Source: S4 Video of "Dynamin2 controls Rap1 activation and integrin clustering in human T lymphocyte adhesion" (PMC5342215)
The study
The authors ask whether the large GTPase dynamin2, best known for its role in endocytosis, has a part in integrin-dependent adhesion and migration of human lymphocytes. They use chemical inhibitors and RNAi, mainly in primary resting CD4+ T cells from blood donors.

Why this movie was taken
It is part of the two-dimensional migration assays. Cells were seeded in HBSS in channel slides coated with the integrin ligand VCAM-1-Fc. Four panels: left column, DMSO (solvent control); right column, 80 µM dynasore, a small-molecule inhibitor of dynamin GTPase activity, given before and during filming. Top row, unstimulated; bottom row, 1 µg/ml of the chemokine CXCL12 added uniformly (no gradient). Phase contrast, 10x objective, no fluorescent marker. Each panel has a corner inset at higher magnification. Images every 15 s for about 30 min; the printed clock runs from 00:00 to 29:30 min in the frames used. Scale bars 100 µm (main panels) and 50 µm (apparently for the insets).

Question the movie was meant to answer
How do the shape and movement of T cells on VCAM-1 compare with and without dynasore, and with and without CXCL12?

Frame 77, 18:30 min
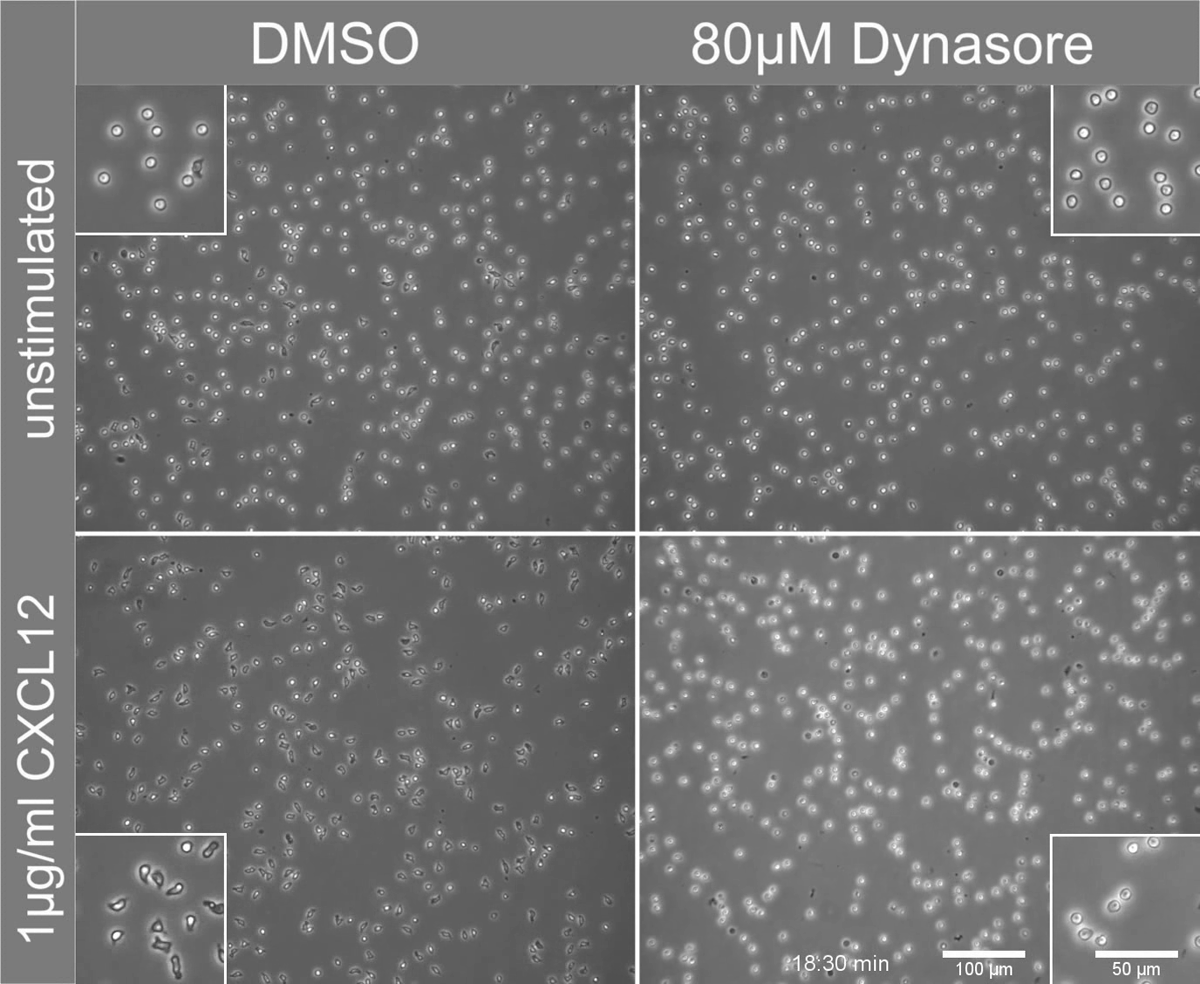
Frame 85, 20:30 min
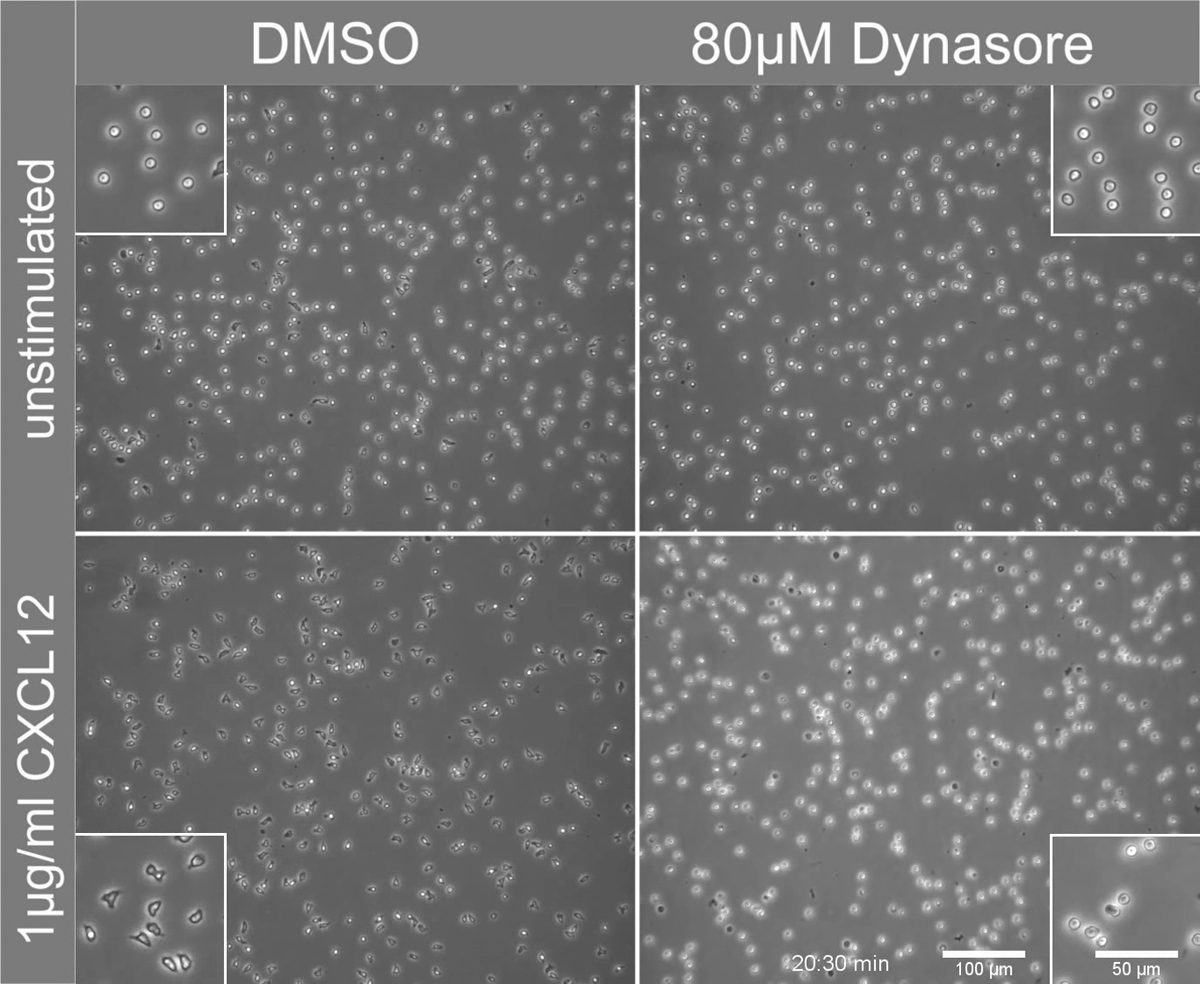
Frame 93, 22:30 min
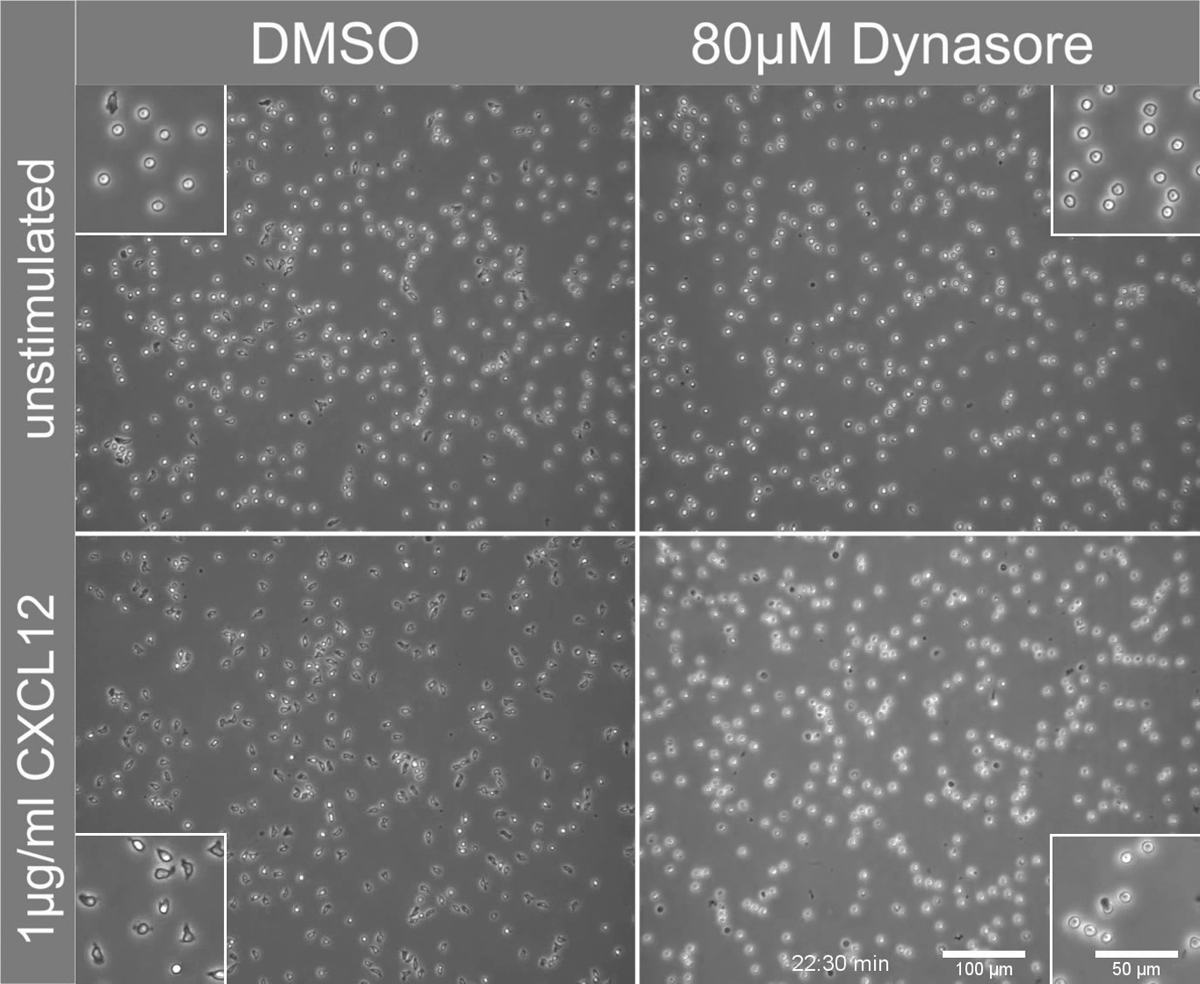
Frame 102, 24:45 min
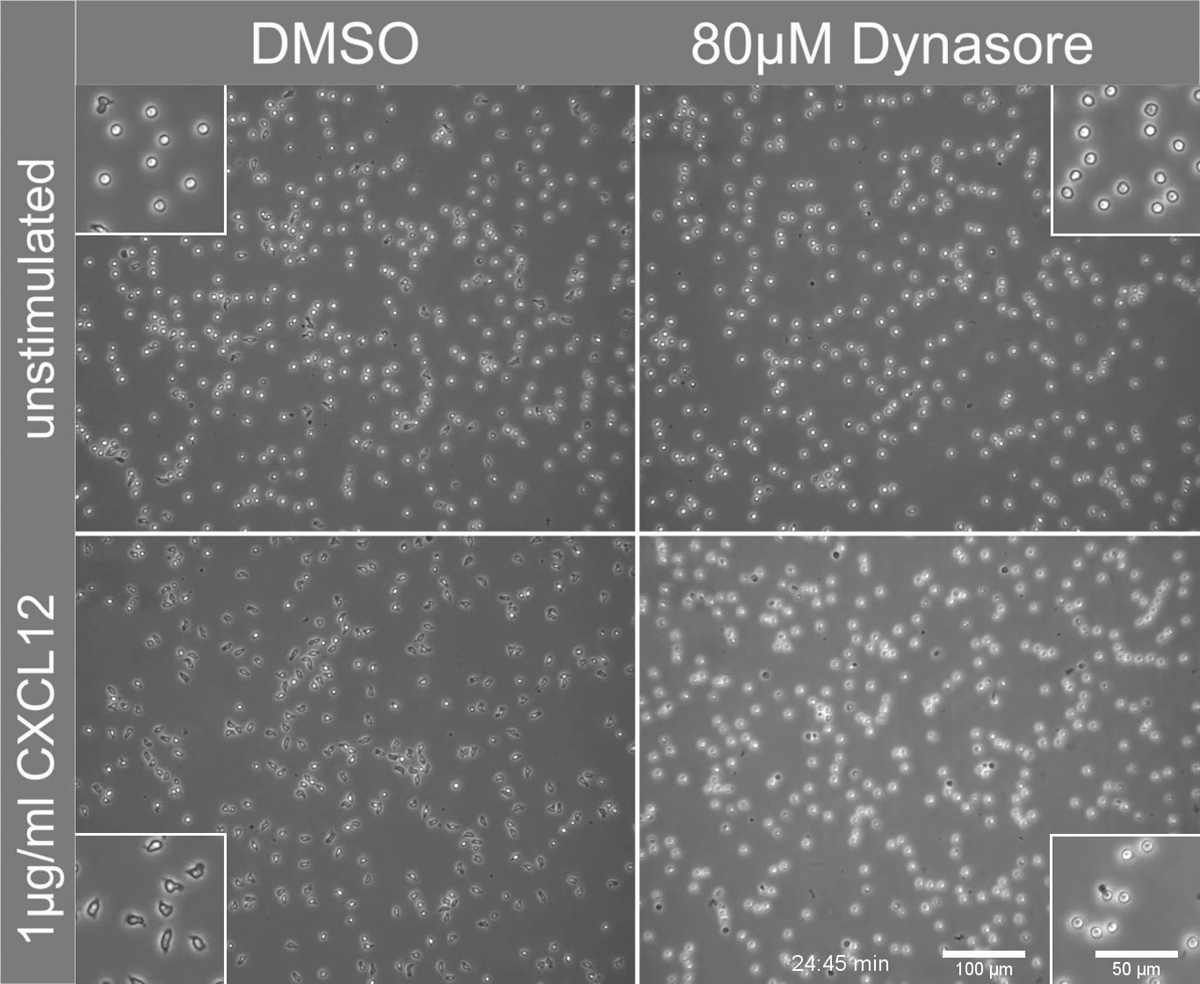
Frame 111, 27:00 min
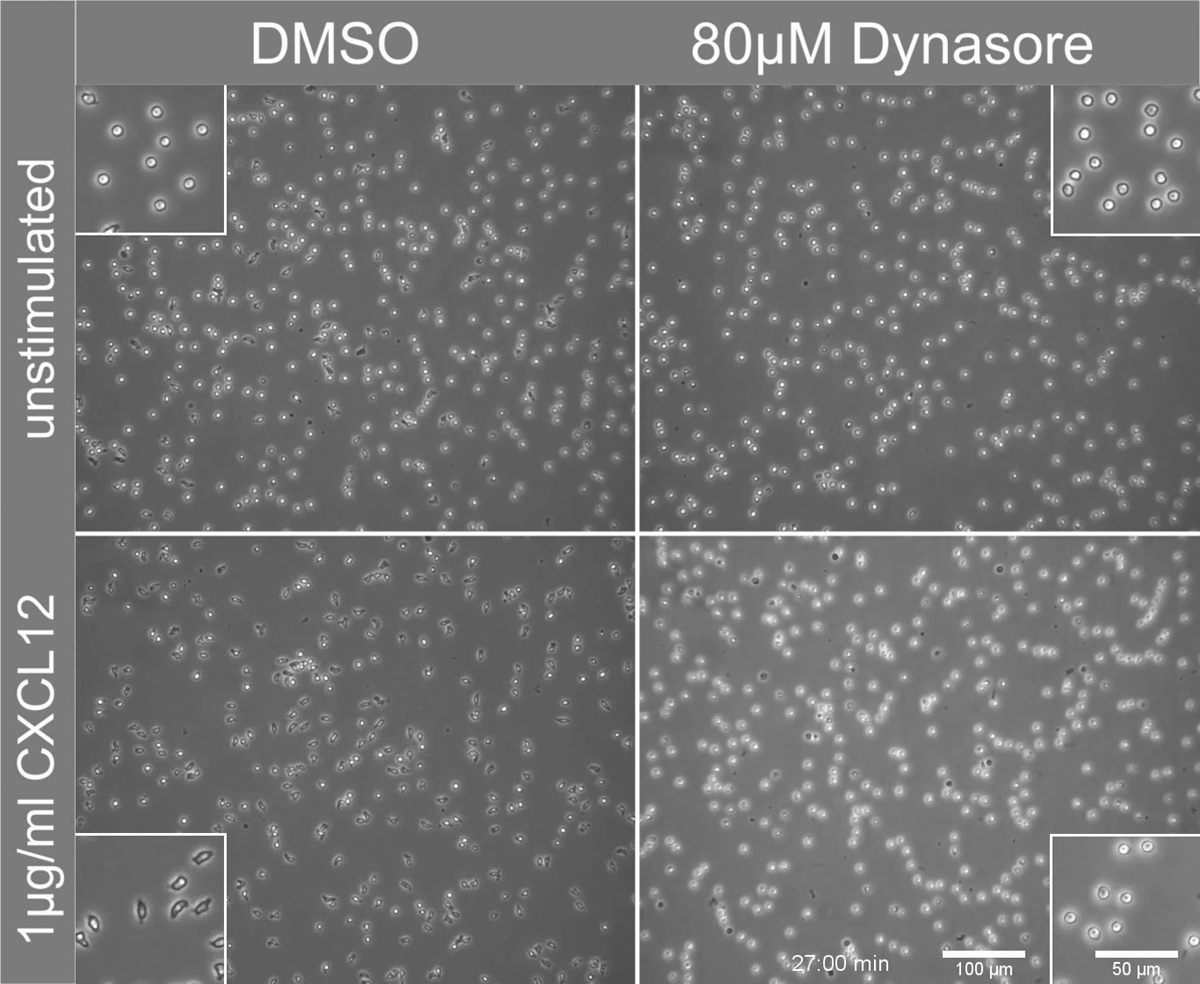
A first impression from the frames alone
A drugged cell grows one large blunt lobe and takes it back over about seven and a half minutes, without travelling. Seen: the lobe starts near 19:00, is largest near 24:15 while the bright body looks smaller, and is gone by about 26:45, leaving a full-sized, slightly oval cell in place. Known: ordinary blebs usually expand in seconds and retract within a few minutes at most, so this slow, single protrusion is unusual. Inference: protrusion is uncoupled from symmetry breaking and adhesion. The lobe could be a bleb whose cortex is not rebuilt, a stalled pseudopod, or early injury. Dynasore may therefore block conversion of a protrusion into a front rather than all protrusion.

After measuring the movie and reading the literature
Unattached drugged T cells slowly make reversible lobes
Two T cells treated with the drug dynasore, one with and one without chemokine, each slowly pushed out a single blunt lobe and took it back over roughly seven to nine minutes, becoming round again; cause and mechanism were not tested.

What is missing comes first: no actin, membrane or viability marker, no dynamin2 RNAi movie and no unattached undrugged control. Cause and mechanism are untested.

The event itself is real. In the enlarged dynasore+CXCL12 group a round cell becomes slightly oval near 18:30-19:00, shows a dark blunt lobe from 19:45, is most lobed at 24:00-24:15 and has no lobe at 26:45. The bright body looks small while the lobe is large, a neck joins them, and the body refills. The event is also in the unmagnified field. Growth takes a little over four minutes and withdrawal a little over two.

The cell's net shift is 7.7 µm. Other tracked drugged cells reach that (90th percentile 9.25 µm), but my tracker loses moving cells and failed its control on migrating cells. A small active shift is not excluded. The swivelling is a visual impression; measuring it failed.

A second clear cycle occurs in the UNSTIMULATED dynasore panel, lasting at least about 7.75 min. So the count is two cells in S4, one per dynasore panel, among several hundred cells; CXCL12 is not required. None was found in the two dynasore panels of S3, although the detector misses weak lobes. Against drug specificity, a DMSO cell on ICAM-1 extends dark lobes again and again with little travel for long spells. Its lobes are ragged and redirect within about a minute, but one cell cannot establish a difference in lifetime.

The part of the reader's interpretation that fits is protrusion without effective adhesion: the paper shows that dynasore sharply lowers adhesion to VCAM-1. The suggestion that dynasore stops a protrusion from becoming a front does not fit. Suspended dynasore+CXCL12 cells are elongated with polar actin, though with smaller pseudopodia and no uropod. Drugged cells pass filters like controls and migrate in collagen at reduced speed. I favour a weak front that cannot grip. An inconvenient point is that unstimulated drugged cells in the same figure are mostly round, yet one of our two lobed cells is unstimulated.

A bleb with slow cortex repair remains possible. Blebs in Arp3-depleted T cells take about 19 s out and 32 s back, far faster, but dynasore can destabilise F-actin off-target. Injury is unlikely given recovery.

The paper plots only tracks and speed for this assay. What is left as new is the live cycle and its timing in two cells: a modest example of a known behaviour.

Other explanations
(1) Bleb with slow cortex repair, about 23%. For: smooth, round, necked lobe; dynasore reported to destabilise F-actin independently of dynamin. Against: about 4.3 min growth, versus 19 s out and 32 s back in Arp3-depleted CTLs. Not excluded without actin imaging. (2) Early injury, about 8%. For: permanently dark cells in the panel, no viability data found. Against: the cell is round and bright again to the end. (3) Debris or neighbour, about 4%. For: drifting particles made most detector hits. Against: lobe continuous with a body that shrinks and refills, in both cells. (4) Dynasore blocks conversion of protrusion into front: not supported as stated. Drugged cells still polarise in suspension, chemotax through filters and migrate in 3D; a partial defect remains possible. (5) CXCL12 required: contradicted by 1 of the 2 cycles. (6) Lobing specific to the drug: weakened by the DMSO cell in a check, though its lobes are ragged, often multiple and change direction within about a minute, unlike the 2 smooth single lobes.

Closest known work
PMC5342215 (opened): source paper; same cells, drug and chemokine, polarised protrusions in fixed suspended cells; left as new: only the live grow-and-withdraw cycle and its timing, in 2 cells, one without CXCL12. PMC7028084 (opened): Arp3-depleted T cells bleb, about 3 µm, 19 s out and 32 s back, several at the leading edge; faster, multiple, genetic. PMC2808253 (opened): CXCL12-stimulated CCRF-CEM T cells on nocodazole make bleb-like protrusions and lose stable polarity; different drug, cells still migrate. PMC4396812 (opened): review; dynasore destabilises F-actin and blocks ruffling without dynamins; no T-cell lobe. PMC4328143 (abstract only): stable-bleb zebrafish cells; persistent and migratory.

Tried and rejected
Transient-dark-lobe detector: recovered the known event only for frames 87-103, so it misses small or early lobes; most other dynasore+CXCL12 hits were particles, persistent dark cells or edges. Raw counts are therefore not rates, and panels were not statistically compared. Lobe-body axis tracking failed: the body finder jumped to halos, so swivelling stays a by-eye impression. Displacement tracker failed its positive control on migrating DMSO+CXCL12 cells (12 tracks, median 3.55 µm); its distributions are biased to cells that move little. With that bias, unstimulated DMSO cells gave median 1.47 µm and dynasore+CXCL12 3.66 µm, compatible with looser drugged cells but not a test. Dark-spot counts per panel depend on focus and debris. DMSO low-displacement cases (9 in S4, 11 in S3) were mostly spread or crawling, and several rounded up again within minutes; one was examined closely. A search for swimming or paddling lymphocytes found nothing relevant.

